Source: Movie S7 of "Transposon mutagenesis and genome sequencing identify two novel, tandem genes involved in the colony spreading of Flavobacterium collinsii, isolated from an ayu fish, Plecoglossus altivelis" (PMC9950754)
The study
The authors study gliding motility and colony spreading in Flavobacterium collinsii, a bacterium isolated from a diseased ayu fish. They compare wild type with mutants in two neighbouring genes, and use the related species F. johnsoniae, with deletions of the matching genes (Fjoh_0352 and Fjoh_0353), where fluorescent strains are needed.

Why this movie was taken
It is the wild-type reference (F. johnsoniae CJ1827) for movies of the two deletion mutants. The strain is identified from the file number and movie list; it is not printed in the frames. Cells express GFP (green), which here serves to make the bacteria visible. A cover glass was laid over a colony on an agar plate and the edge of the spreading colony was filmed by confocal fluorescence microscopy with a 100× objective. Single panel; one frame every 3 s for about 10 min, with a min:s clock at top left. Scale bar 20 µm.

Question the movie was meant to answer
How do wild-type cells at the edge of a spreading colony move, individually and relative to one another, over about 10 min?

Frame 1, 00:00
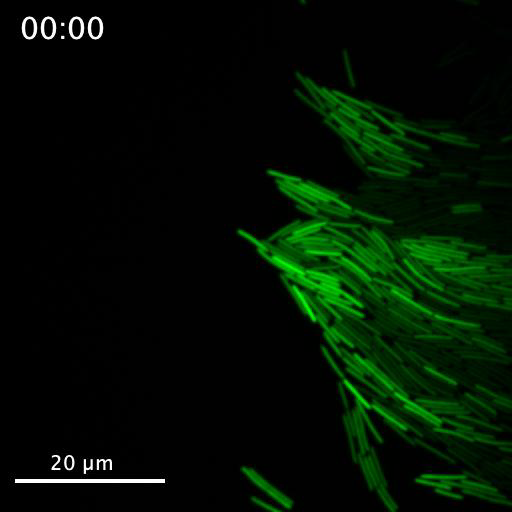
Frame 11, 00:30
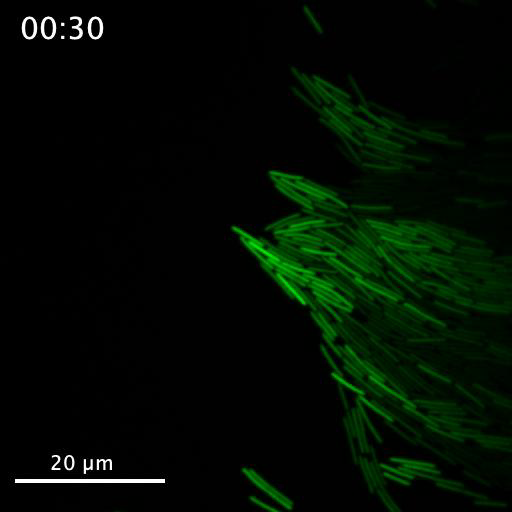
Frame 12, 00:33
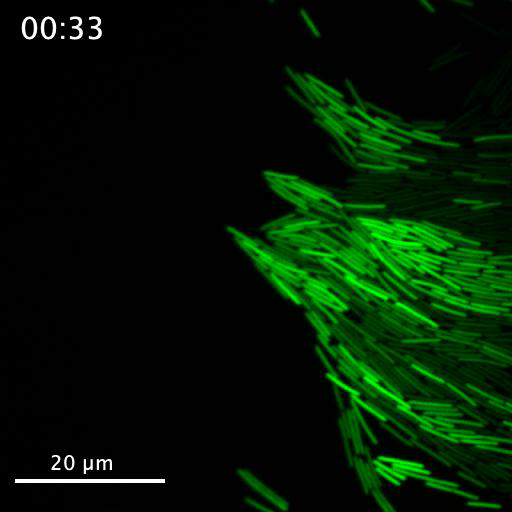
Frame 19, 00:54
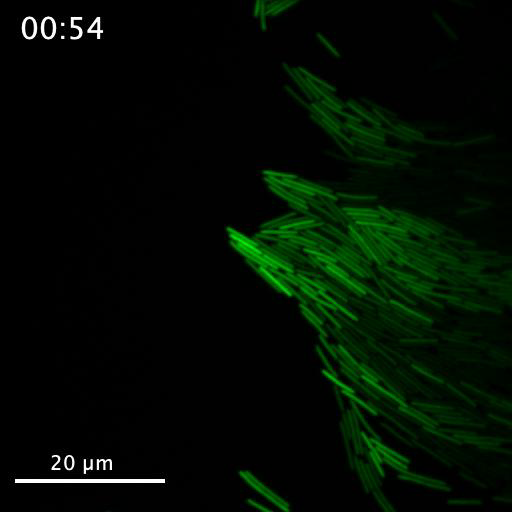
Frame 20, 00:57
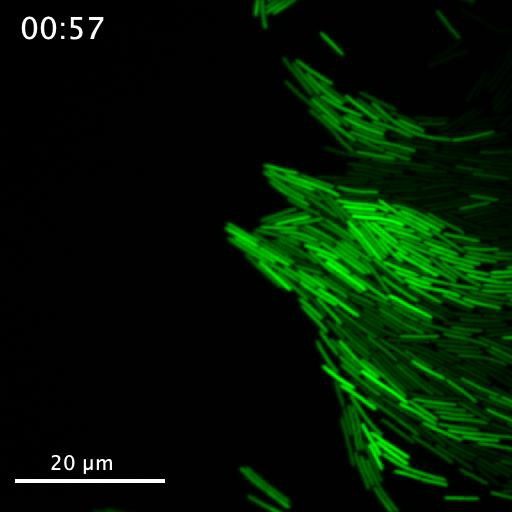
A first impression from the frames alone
A dim raft appears pinned at the lower bend for about 5 min while brighter cells stream past or across it. Seen: a ladder-like raft of weakly fluorescent, steep rods lies at nearly the same place in sheets from 00:00, 02:12, 03:57, 04:33 and 05:12. Over the same time brighter rods pass along or over this site, including the rod that covers about 14 µm in 39 s. A faint remnant may persist later. The notes describe moving rafts here but not this immobile one. Inference: part of the wild-type population may be non-gliding, attached too tightly, or at another height (on the agar or under the cover glass), serving as a floor or guide rail for moving cells. Its dimness could be focal height rather than low GFP.

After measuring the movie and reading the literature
A parked raft of cells beside moving neighbours
At the edge of one spreading wild-type Flavobacterium colony, a small raft of side-by-side cells stayed parked for about five minutes while other cells glided past, a state that was far more common in movies of the two deletion mutants.

What causes the stop cannot be tested here: there is no z-stack, viability stain, replicate wild-type movie or preparation without a cover glass. What can be tested is whether the cells stay.

A gliding colony edge is expected to flow. In this wild-type Flavobacterium johnsoniae movie most of it does, but one ladder of about 11 steep rods at the lower bend stays (1 raft, 1 movie). Its left side was tracked in every frame from 1 to 112, within 0.5 um of its start at the sampled frames from 31 on; boxes on other colony cells were held in a median 19% of frames 1-92. Rod ends and gaps also stayed put to about frame 92, so cells are not merely sliding along fixed lanes. Meanwhile neighbours covered 3.6 um in 27 s and about 5.6 um in 12 s. Against this, whole-raft and lower-raft templates lost lock, and the lower lanes fell from 2 of 2 at frame 76 to 0 of 2 at frame 105 as bright cells moved in. About half the rods are still seen by eye at frame 200.

The interpretation is partly supported. The cells are non-gliding over minutes. A separate floor is less likely: the raft brightened much like its neighbours at two of three refocus jumps, less so at the third, and its edge stayed sharp. Crossing over it was not shown, yet the inner flank also seems to have dim lingering rods with bright ones passing, so layering stays open. A guide-rail role is untested. The raft was dim from frame 1, fell from 0.45 to 0.2-0.3 of passing cells by frame 65 and levelled. Bleaching tests were mixed.

By one criterion, 5 of 94 wild-type boxes were parked, against 59 of 65 in the Fjoh_0352 deletion and 15 of 36 in the Fjoh_0353 deletion. Only one of the five lies on this raft; the other four are in the inner flank, so it is not unique. There is one movie per strain. The paper describes still cells only for the mutants and calls wild type actively gliding; the image of Fig S3 could not be opened.

The nearest known result is PMC7807042, from the same group: seemingly stationary or oscillating wild-type cells at dendrite tips. Another T9SS glider forms immotile patches in moving swarms (PMC11773418). What is left is a single counted wild-type example: real, modest, a new case of a known kind, with sticking to the preparation not excluded.

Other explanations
1. Raft in another layer, a floor under the moving cells: about 20%. For: it is dim, and the inner flank also seems to have a dim lingering background with bright rods passing. Against: refocus response and edge width; in frames 93-100 the bright rod seems to displace dim rods rather than cross them. True overlap not shown, no z-stack.

2. Standing pattern with turnover: about 3% up to frame 76. Against: rod ends and gaps stay put, which sliding cells would not give. After frame 92 turnover of some lower and inner members is possible, because their lanes are lost.

3. Dead or permanently non-motile cells, or low expressers: about 15% for some members. For: low GFP, some visible to frame 200. Against: hints that some leave. No viability stain.

4. Preparation artefact (cells stuck by the cover glass laid on the colony, a check, or a dry spot): not separable from the best reading.

5. Guide rail: not tested. Cells slide along its side, but streams are aligned elsewhere without it.

Rivals 3 and 4 overlap with the best reading, so the figures do not sum to 100.

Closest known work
Nearest: PMC7807042 (opened in passages): wild-type F. johnsoniae cells at dendrite tips 'seemed to be stationary or to oscillate' in 100 s confocal movies, though most shifted slightly; on 1% agar with glucose no individual movement was detected. Same species and group. Differs: there it is the general state, on other media. Left as new here: one parked wild-type raft amid fast streams, counted against the mutants.
PMC9950754 (source, opened in passages): still cells with others gliding past, in the mutants; wild type called actively gliding.
PMC11773418 (opened in passages): Capnocytophaga ochracea, another T9SS glider, forms immotile microcolonies while other cells move. Same kind, larger and longer scale.
PMC7918930 (opened in passages): wild-type clusters reuse paths, taken to suggest a track; static lines of cells in the sprB mutant.
PMC8481357 (opened in passages): moving F. johnsoniae microcolonies, different.
PMC8269157 (opened in passages): side-to-side contacts at wild-type edges by EM, no motion.
PMC5879114 (keyword search): no match.
PMC9200279 (search opening only): immobile clusters nucleating in B. subtilis swarms.

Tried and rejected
Standing pattern: rejected to frame 76 for the tracked rods and rod ends. My transverse kymographs alone could not exclude sliding along the lanes, so the end/gap test was added. Focus height as the cause of the dimness: disfavoured, not excluded. Photobleaching as full cause: pixel-age test showed no clear decay; newcomer/resident ratio was 0.85-4.69 in wild type with few resident pixels late on, about 0.9-2.3 in the mutants with no trend. Crossing over the raft: looked for in frames 92-105, not shown. Clump as fiducial: only partly usable. My first claim that the raft is a unique wild-type pocket: dropped after the census.

